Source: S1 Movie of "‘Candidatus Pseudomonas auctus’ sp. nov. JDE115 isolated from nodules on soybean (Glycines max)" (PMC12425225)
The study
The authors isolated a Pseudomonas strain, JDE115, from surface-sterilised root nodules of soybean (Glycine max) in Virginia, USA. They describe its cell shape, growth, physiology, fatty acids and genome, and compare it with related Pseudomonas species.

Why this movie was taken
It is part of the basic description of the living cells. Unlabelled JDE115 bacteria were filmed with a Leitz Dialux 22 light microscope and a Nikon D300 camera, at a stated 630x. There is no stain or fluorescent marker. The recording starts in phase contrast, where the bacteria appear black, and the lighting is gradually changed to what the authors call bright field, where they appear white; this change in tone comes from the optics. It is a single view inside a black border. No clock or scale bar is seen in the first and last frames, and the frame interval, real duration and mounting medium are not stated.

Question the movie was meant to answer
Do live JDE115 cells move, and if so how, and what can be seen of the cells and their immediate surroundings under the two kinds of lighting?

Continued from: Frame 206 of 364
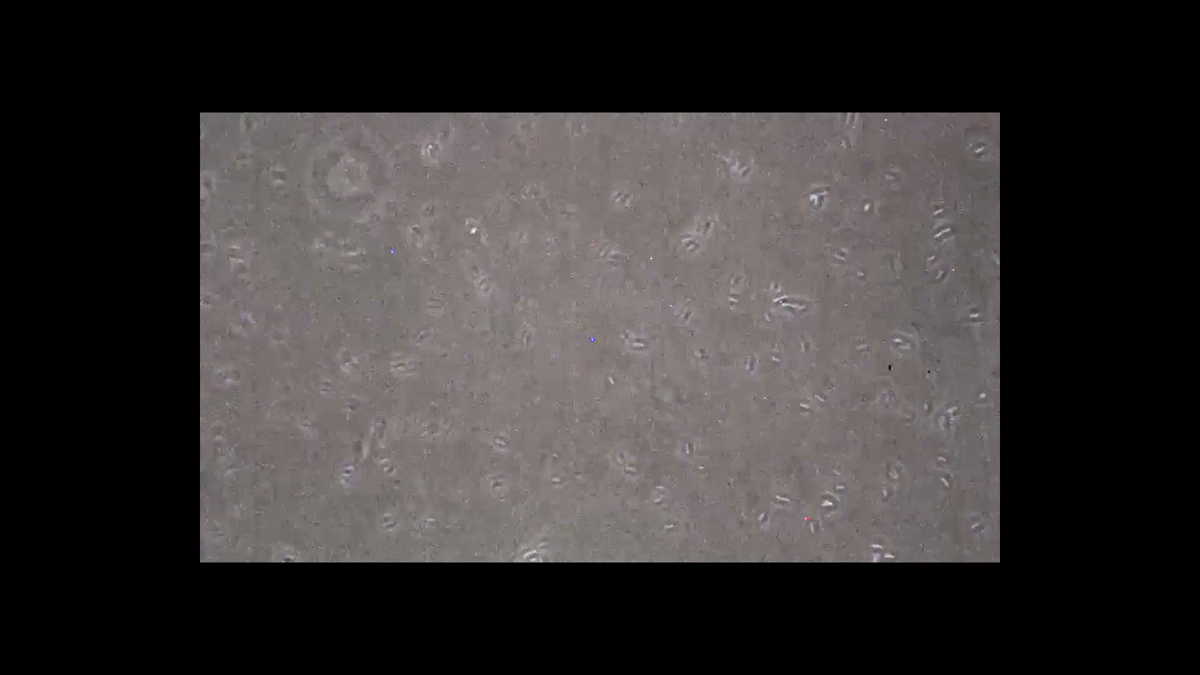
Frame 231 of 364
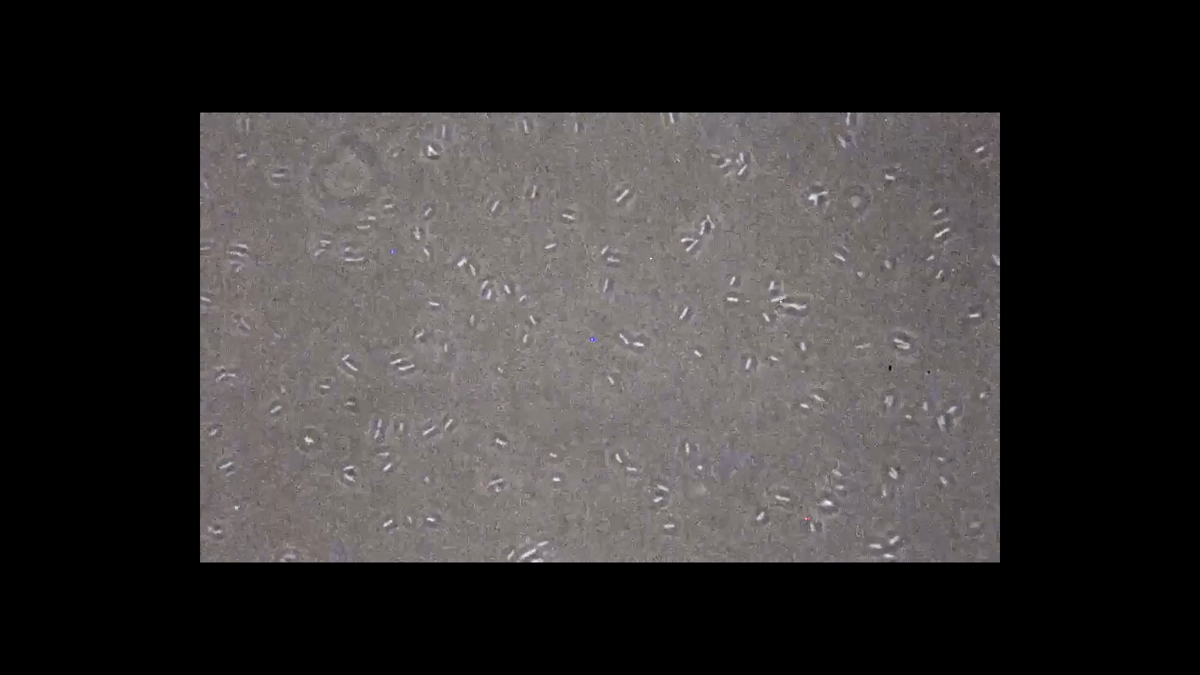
Adhesion outlasts the optical fading: rods on the left that had almost vanished stand out again as singles, V-shapes and close pairs where only blurred traces remained. Detachment did not cause that fading, and most of the apparent new rods are attached JDE115 cells brought back by focus and lighting. Their bright bodies are optical too.

The slow traveller from the last note looks like a drifting cell. It descends at a nearly even pace, roughly half a body length every four frames, slightly leftward, while its outline lengthens from a spot into a rod and changes angle. It ends beside an attached rod, but contact is unproven. Another rod just to its right descends at nearly the same pace, which suggests both are carried by weak flow or settling along a tilt.

Below the middle, a soft cell that has been going down and left swings round and runs down and right at about half a body length per frame. So sharp a turn, with the slow cells still descending as before, favours a swimmer changing course over drift.

In the upper right, the stalled cell stays almost in place, turning through several angles, then blurs into a soft ring. It seems to hover just off the glass or pivot loosely on it, and is not firmly attached.

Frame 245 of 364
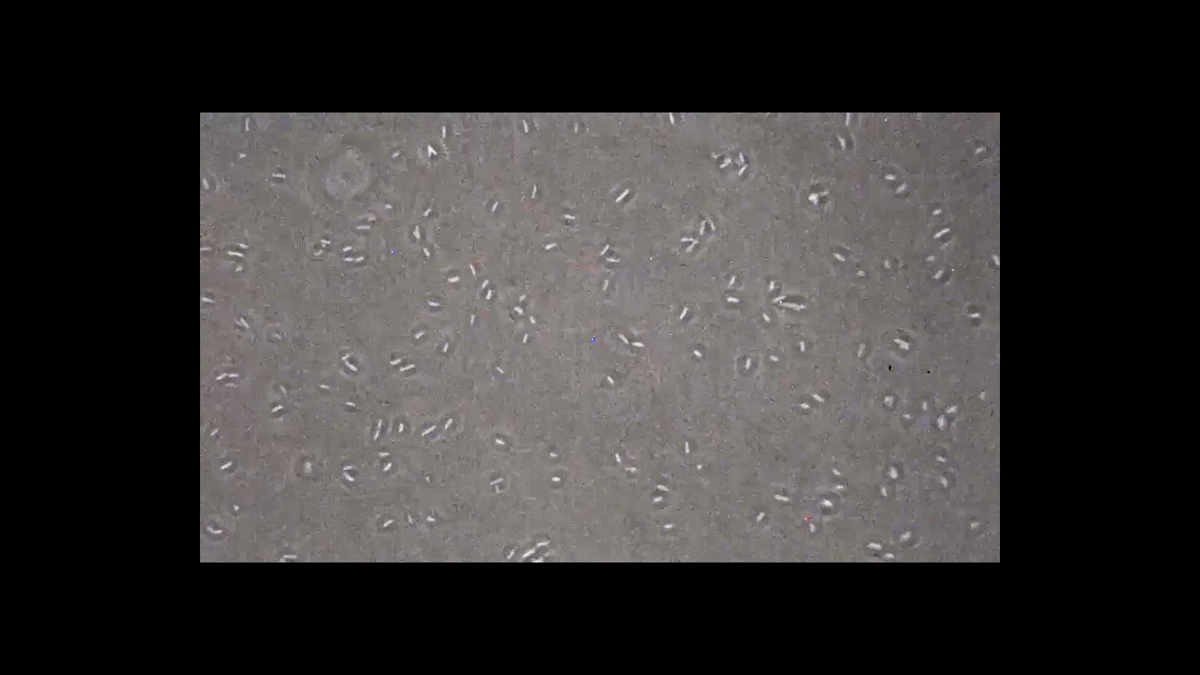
A JDE115 cell now leaves the surface region under what looks like its own power. The hovering cell in the upper right sharpens into a rod, moves off to the right, then upward and right past an attached neighbour at about half a body length per frame, its long axis close to its path. The other clear travellers here are slow and sinking, so this sudden start against their heading is strong evidence of swimming, and its stay ended in departure, not adhesion. In *P. aeruginosa*, flagellar rotation promotes leaving a surface under flow (PMC12802323).

Right of centre, an anchored rod spins in place, turning counterclockwise through about two-thirds of a turn with hardly a backward step. Thermal pivoting would go both ways; a flagellar motor working against a tether probably turns it.

Slow transport continues too. The slow traveller that ended beside an attached rod separates from it, descending slightly leftward by just over a body length; contact, if it happened, did not hold. A rod to its right descends slightly rightward at a similar pace. Farther down on the left, a bright cell sinks about two body lengths and spreads into a soft disc, probably leaving the focal plane. The other anchored rods keep their places.

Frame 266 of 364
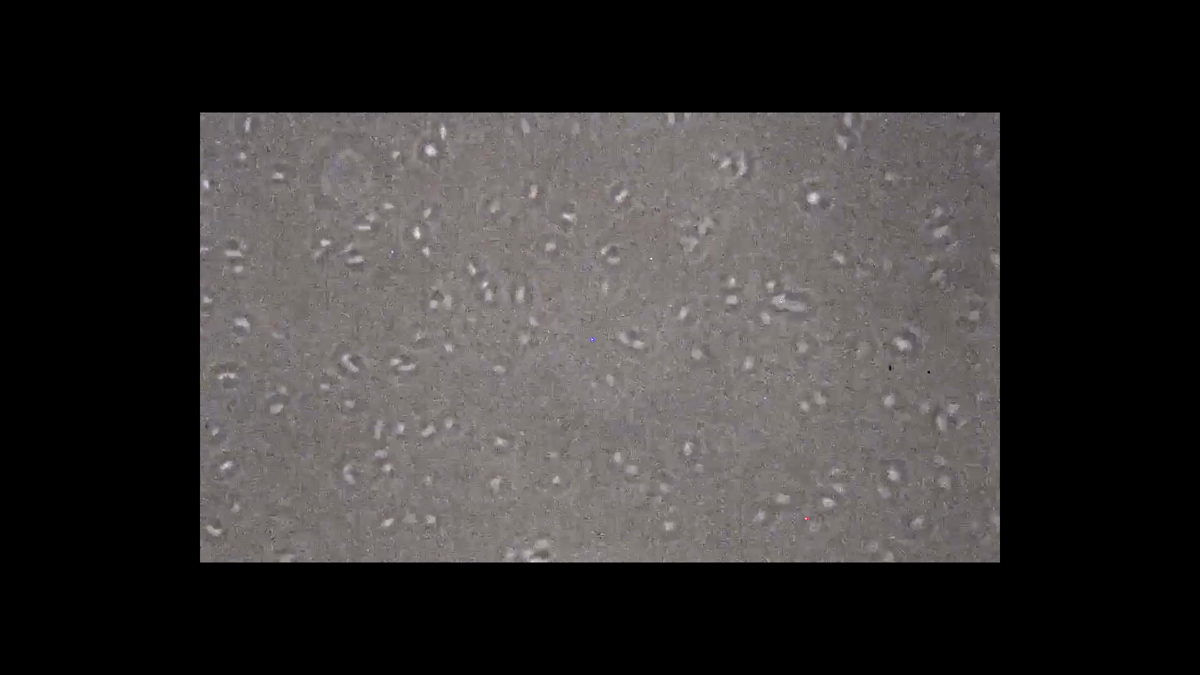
Drifting, swimming and spinning JDE115 cells now coexist above an anchored majority. In the upper right, the rod that left the surface region runs on right and upward for about four body lengths, then blurs and fades, probably by leaving the focal plane. Right of centre, the tethered rod keeps turning counterclockwise, through another two-thirds of a turn, until defocus hides it. That persistence strengthens the case for a flagellar motor.

The slow cells on the left still share a downward heading. The soft cell on the lower left covers a little over two body lengths in about fourteen frames before it fades. Farther up, a second cell moves on nearly the same heading at less than half that speed and shortens from a rod to a rounder spot, probably as it tips. It ends beside an attached rod, but contact isn't shown. A weak current, slowest near the glass, would explain this pair; settling along a tilt remains possible.

At the right edge, a bright cell slides into view near an attached one and stays close by, possibly a new arrival.

Attached rods across the field broaden into rounded spots together, so defocus is the likely cause, not a change of cell shape.

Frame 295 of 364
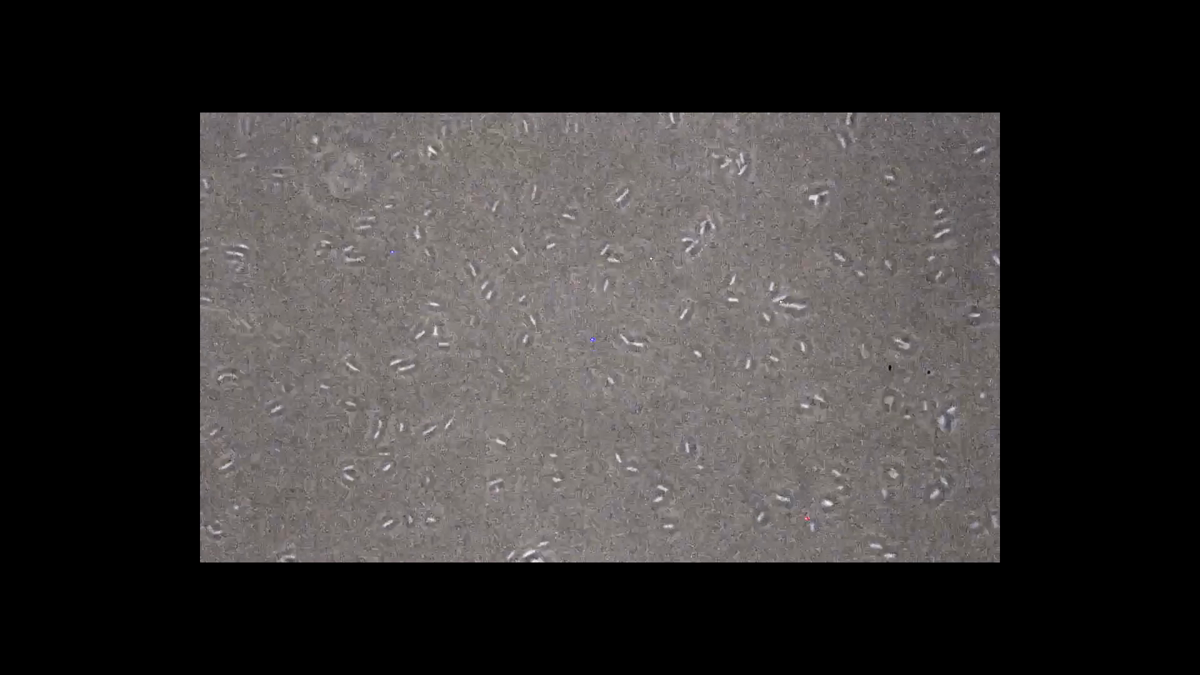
Two slow JDE115 rods now travel in nearly opposite directions, so shared drift cannot explain all the slow motion. In the left half of the field, one rod moves away from beside an attached cell and climbs steadily for about three body lengths. Its path bends left near the end, and its long axis roughly follows. A few body lengths away, a second rod, probably the one that ended beside an attached cell in the last note, goes on descending slightly leftward by two to three body lengths and slips past its neighbours.

Both advance persistently rather than jittering back and forth, which makes Brownian motion alone less likely. Weak flagellar swimming close to the glass is now probable for at least one cell, although a small local eddy could still carry both.

The cell that came in at the right edge is staying, and once in focus it turns in place, about half a turn counterclockwise. It has probably become tethered. The spinning rod right of centre also resumes its slow counterclockwise turn as it comes back into focus.

The rounded spots sharpen together into the same anchored singles, pairs and V-shapes. That supports defocus as the cause of their rounding and shows that adhesion persisted.

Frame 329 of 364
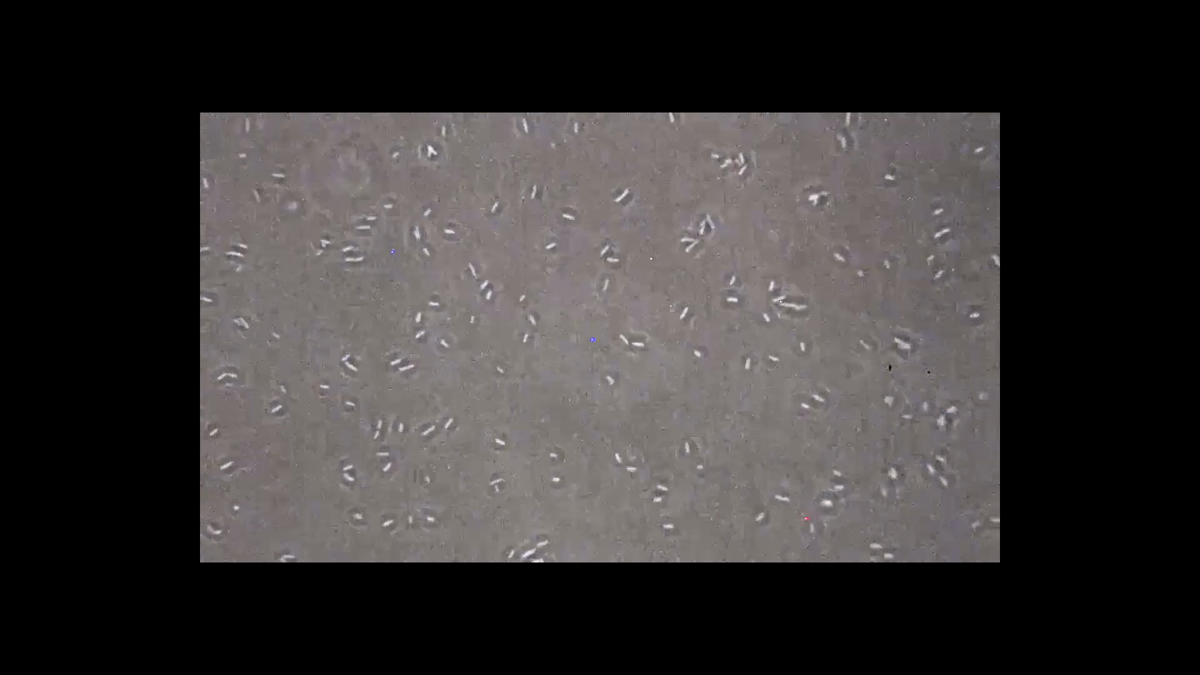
Active JDE115 motion is now plain. At the right edge, the tethered rod spins counterclockwise through about two full turns, nearly every step in the same sense. The rod right of centre turns the same way through about two-thirds of a turn, then slows. Such one-way rotation points to flagellar motors working against a tether, though no filament is visible. By contrast, a rod left of centre swings to and fro around one spot, as thermal pivoting would.

On the far left, a rod comes in beside two attached rods, lies against them for about eight frames, then leaves from their other end and climbs at about half a body length per frame. Its stop, new direction and climb against the sinking cells make swimming very likely; brief contact did not hold it.

The climber of the last note continues left past attached neighbours for several body lengths, still aligned with its path. At the bottom left, another rod enters and travels up and left, its axis following its course. A bright, compact cell in the upper left descends about five body lengths and ends as a soft spot, so drift would suffice.

Near the pivoting rod, one rod edges round an attached neighbour by about two body lengths, swinging through several angles; that wandering looks Brownian. Most anchored rods remain fixed.

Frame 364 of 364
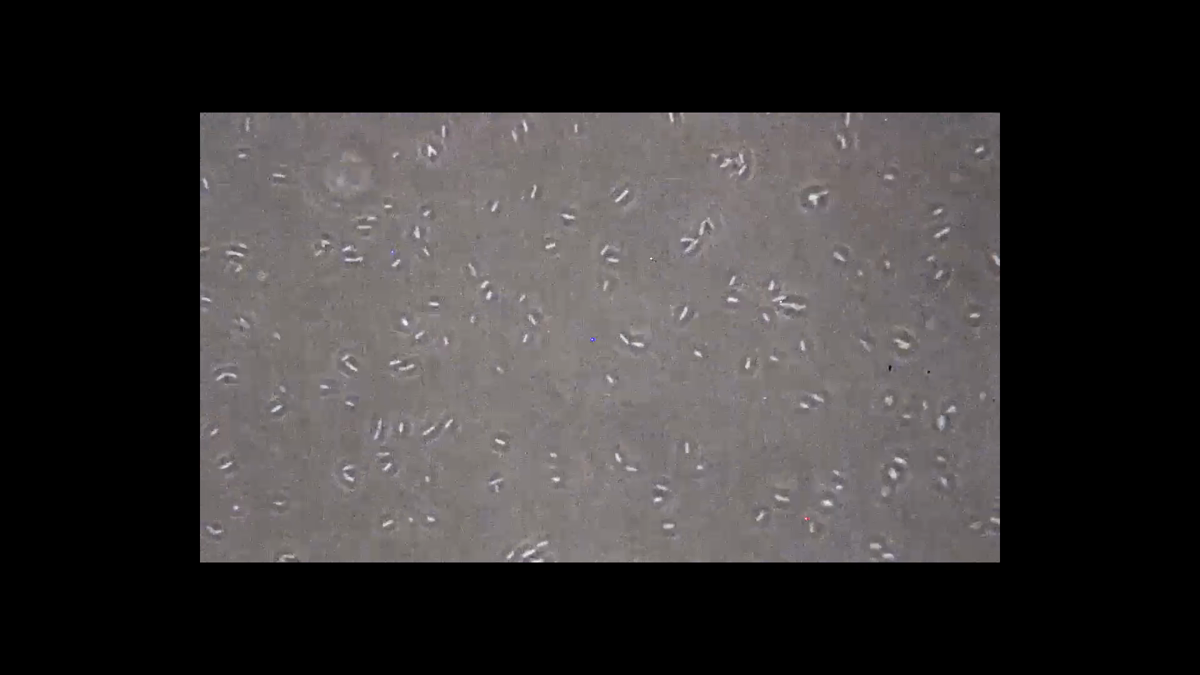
JDE115 ends the movie with swimmers and a tethered spinner still working among anchored cells. The far-left swimmer curves from climbing to leftward, passes close to an attached rod and leaves at the edge, its path steadily bent as in bacteria swimming beside glass. At the right edge, the tethered rod makes about two more counterclockwise turns, then holds one angle for the last nine or so frames; the rod right of centre has also stopped turning. In *P. aeruginosa*, most flagellum-tethered cells stop rotating and then lie down on the surface (PMC6855561); whether these cells are doing so is a guess.

Contact delays without holding. The climber goes left, nearly stalls beside an attached rod, then slips past its neighbours down and left at about one body length every six frames. Its new heading resembles that of the soft cell farther left, which drifts down and left about six body lengths. At the bottom left, the other rod keeps going left, in line with its axis.

The turning rod left of centre keeps swinging both ways, so thermal pivoting on one attachment explains it better than a motor. Its wandering neighbour creeps by only a body length.

Most rods stay anchored to the end. Adhesion dominates, and a minority swims; flagella and pili remain unseen.

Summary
JDE115 lives here as two groups that exchange a few cells: rods anchored to a surface, probably the glass, and a minority moving in the fluid. Adhesion dominates. The same singles, end-to-end pairs and V-shapes seen in frame 1 keep their places to frame 364, with no visible crawling, growth or completed division. Their reversal from dark to bright is optical, and their temporary fading was not detachment.

The travellers show both drift and swimming. Up to about frame 88 nearly all of them stream left and slightly upward on parallel paths; around frames 88–99 separated cells bend together, and most then head downward and slightly left. That is best read as a current that changed direction. Against it, some cells go their own way: rods running right and downward (frames 108–124 and 144–174), a cell that hovers and then swims off right and upward (about frames 238–252), and a far-left rod that stops beside attached cells, leaves and curves away (frames 312–340). Two tethered rods spin persistently counterclockwise, one around frames 228–260 and again to about 325, the other from about frame 283 to 355.

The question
Yes: some live cells move, while most stay anchored. Swimming is well supported by the runs that oppose or cross the general stream and by the one-way spinning of tethered cells, which probably reflects flagellar motors. The parallel early runs are weak evidence, because a current carries them; one rod even travels broadside (frames 57–87). Drift and Brownian motion explain many slow cells. Without a known frame interval no speed in real units can be given. Pilus-driven crawling was not evident.

Under phase contrast (frame 1), the cells are dark rods; under the later lighting (frames 245 and 364), the same rods are bright. Pale halos, dark surrounds and stripes are optical, so they do not show a capsule. Flagella and pili are unresolved.

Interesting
1. Most rods hold both position and angle, unlike the few that pivot. They may adhere along their length, or at several points, a possible first step toward root colonisation. Stable adhesion is well supported; the mechanism and the link to roots are guesses. Gentle flow could measure detachment in wild type and in adhesin or pilus mutants, on glass and soybean roots.

2. The movie holds its own comparison for tethered cells. The right-edge rod turns counterclockwise through about four turns (frames 296–355) and then stops, while a rod left of centre swings both ways (frames 2–45 and 296–364). A motor is probable for the first and thermal pivoting for the second. In *P. aeruginosa*, most flagellum-tethered cells stop rotating and then attach along their length (PMC6855561), so the stop may be an early surface response; that is a guess. Timed high-speed imaging, with a motor mutant or an ionophore as control, would test it.

3. A near-surface stay can end in departure. One cell hovers in the upper right for about thirty-five frames, then swims away; the far-left rod leaves after about eight frames beside attached cells. Yet the right-edge cell stays for over a hundred frames. In *P. aeruginosa* under flow, flagellar rotation promotes departure (PMC12802323). Whether JDE115 leaves by its motor is likely but untested; three-dimensional tracking of wild type and a paralysed mutant in still fluid could decide.

